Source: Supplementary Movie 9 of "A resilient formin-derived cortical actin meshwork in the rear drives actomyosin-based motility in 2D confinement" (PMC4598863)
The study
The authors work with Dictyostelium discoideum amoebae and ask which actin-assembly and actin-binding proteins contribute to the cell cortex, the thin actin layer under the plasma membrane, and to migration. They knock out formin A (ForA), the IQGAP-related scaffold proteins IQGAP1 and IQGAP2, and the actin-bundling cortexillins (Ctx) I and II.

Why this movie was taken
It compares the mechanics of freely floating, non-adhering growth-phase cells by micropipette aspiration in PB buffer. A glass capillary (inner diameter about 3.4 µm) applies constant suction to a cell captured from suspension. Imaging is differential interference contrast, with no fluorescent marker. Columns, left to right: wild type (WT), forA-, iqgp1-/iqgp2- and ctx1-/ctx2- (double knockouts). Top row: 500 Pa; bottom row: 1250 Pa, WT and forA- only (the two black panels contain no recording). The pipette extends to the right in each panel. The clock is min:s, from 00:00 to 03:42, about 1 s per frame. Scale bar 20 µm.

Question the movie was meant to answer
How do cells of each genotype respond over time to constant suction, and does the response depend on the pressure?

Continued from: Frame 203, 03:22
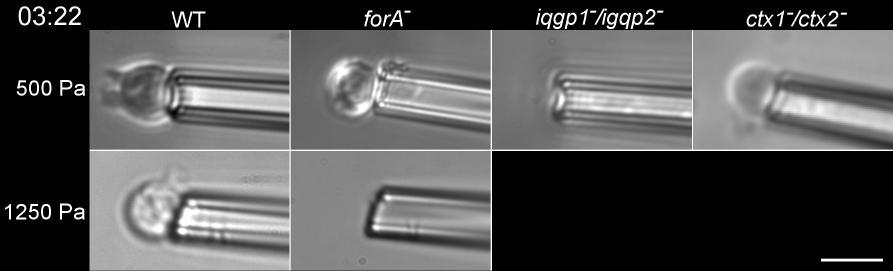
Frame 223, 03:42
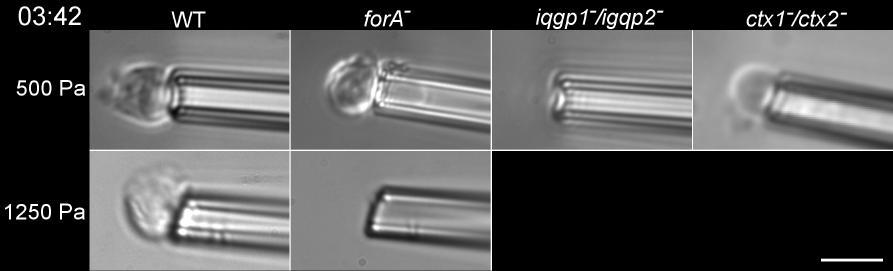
The WT cell at 1250 Pa turns a thin protrusion into part of its main body. The forked projection beside the rim keeps its reach until about 03:29. Its base then widens and granular cytoplasm fills it, leaving a broad lobe that extends the body by roughly 4 µm by 03:42. Actin assembly probably built the projection, and local cortical relaxation with contraction elsewhere could drive cytoplasm into it, although the cell may also be turning. At 500 Pa, WT narrows its two-cornered lobe to a ragged taper as its tongue shortens to about 5–6 µm, the length it had before its advance.

ForA- at 500 Pa yields once more: its front jumps about 3.4 µm between 03:23 and 03:25, to nearly 15 µm, and then holds. Detachment of membrane from a freshly contracted cortex would explain a jump that follows retraction. The rear edge of the collapsed IQGAP-deficient cell travels out of view down its capillary by about 03:40. In ctx1-/ctx2- bright granules drift deeper and the body loses a little more size.

By the end, WT has recovered at both pressures, forA- has lengthened and partly retracted at 500 Pa but failed at 1250 Pa, the IQGAP-deficient cell has failed at 500 Pa, and ctx1-/ctx2- is partly drawn in, in single cells.

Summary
A freely floating Dictyostelium cell resists suction through tension and stiffness in the actin cortex beneath its membrane, and can also pull back what suction takes. All six cells were in place from about 00:01. At 1250 Pa the WT tongue ran to about 25 µm by 00:13, then withdrew to 6 µm by 01:06; it advanced again in steps to about 15 µm from 01:54 and withdrew once more by about 03:10. At 500 Pa, WT kept a tongue of about 3–6 µm, let it reach 12 µm at 02:25 and shortened it again. Both WT cells kept raising ruffles, knobs and lobes. The iqgp1-/iqgp2- cell yielded at once: its tongue was 8 µm long at contact, 37 µm by 00:27, and its body then shrank slowly until the whole cell entered by 03:13. At 500 Pa, forA- lengthened its tongue to about 23 µm by 02:14, partly in sudden jumps, withdrew it to 11 µm by 03:19, and jumped forward again. At 1250 Pa, forA- held a short tongue until about 02:34, ran about 19 µm inward by 02:41 and was gone within three seconds of 02:44. The ctx1-/ctx2- cell held until about 01:18, then yielded in two runs, its tongue passing 38 µm by about 02:06; its body rounded up and shrank slowly to the end.

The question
The movie answers this for these single cells. WT reverses the advance at both pressures; its tongue is far longer at 1250 Pa (25 against 12 µm), so its response does depend on pressure although it never fails. ForA- survives 500 Pa, with partial retraction, but fails after a delay at 1250 Pa. iqgp1-/iqgp2- fails at 500 Pa, and ctx1-/ctx2- is progressively drawn in at 500 Pa without losing its whole body by 03:42. The frames at 00:14, 00:53, 01:37 and 03:22 show this best: the long WT tongue and its recovery, the ctx1-/ctx2- tongue, and the loss of both the IQGAP-deficient body and the forA- body at 1250 Pa. Neither double mutant was recorded at 1250 Pa, tongue lengths are good to 1–2 µm, and with one cell per condition I cannot rank the genotypes firmly.

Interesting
WT at 1250 Pa twice takes in and expels a tongue under constant suction. Contraction of the aspirated cortex is the likely cause: in other work myosin II gathers at aspirated Dictyostelium cortex and was proposed to drive escape (PMC3192770). I am confident of the withdrawal but not of its cause. A myosin II reporter, and a myosin II-null cell under the same load, would test it.

ForA- at 500 Pa jumps 2–3 µm within a second or two, between long holds, and WT makes similar jumps. Membrane may detach from the cortex as a bleb and be caught by a new cortex. Imaging membrane and actin together in the tongue would show whether the old cortex is left behind.

ForA- at 1250 Pa and ctx1-/ctx2- at 500 Pa both hold for over a minute and then run inward within about fifteen seconds. Cortical damage might accumulate until a local break, or a chance detachment might start each run. The delays are clear; the cause is uncertain. The distribution of failure times over many cells and pressures would distinguish these.

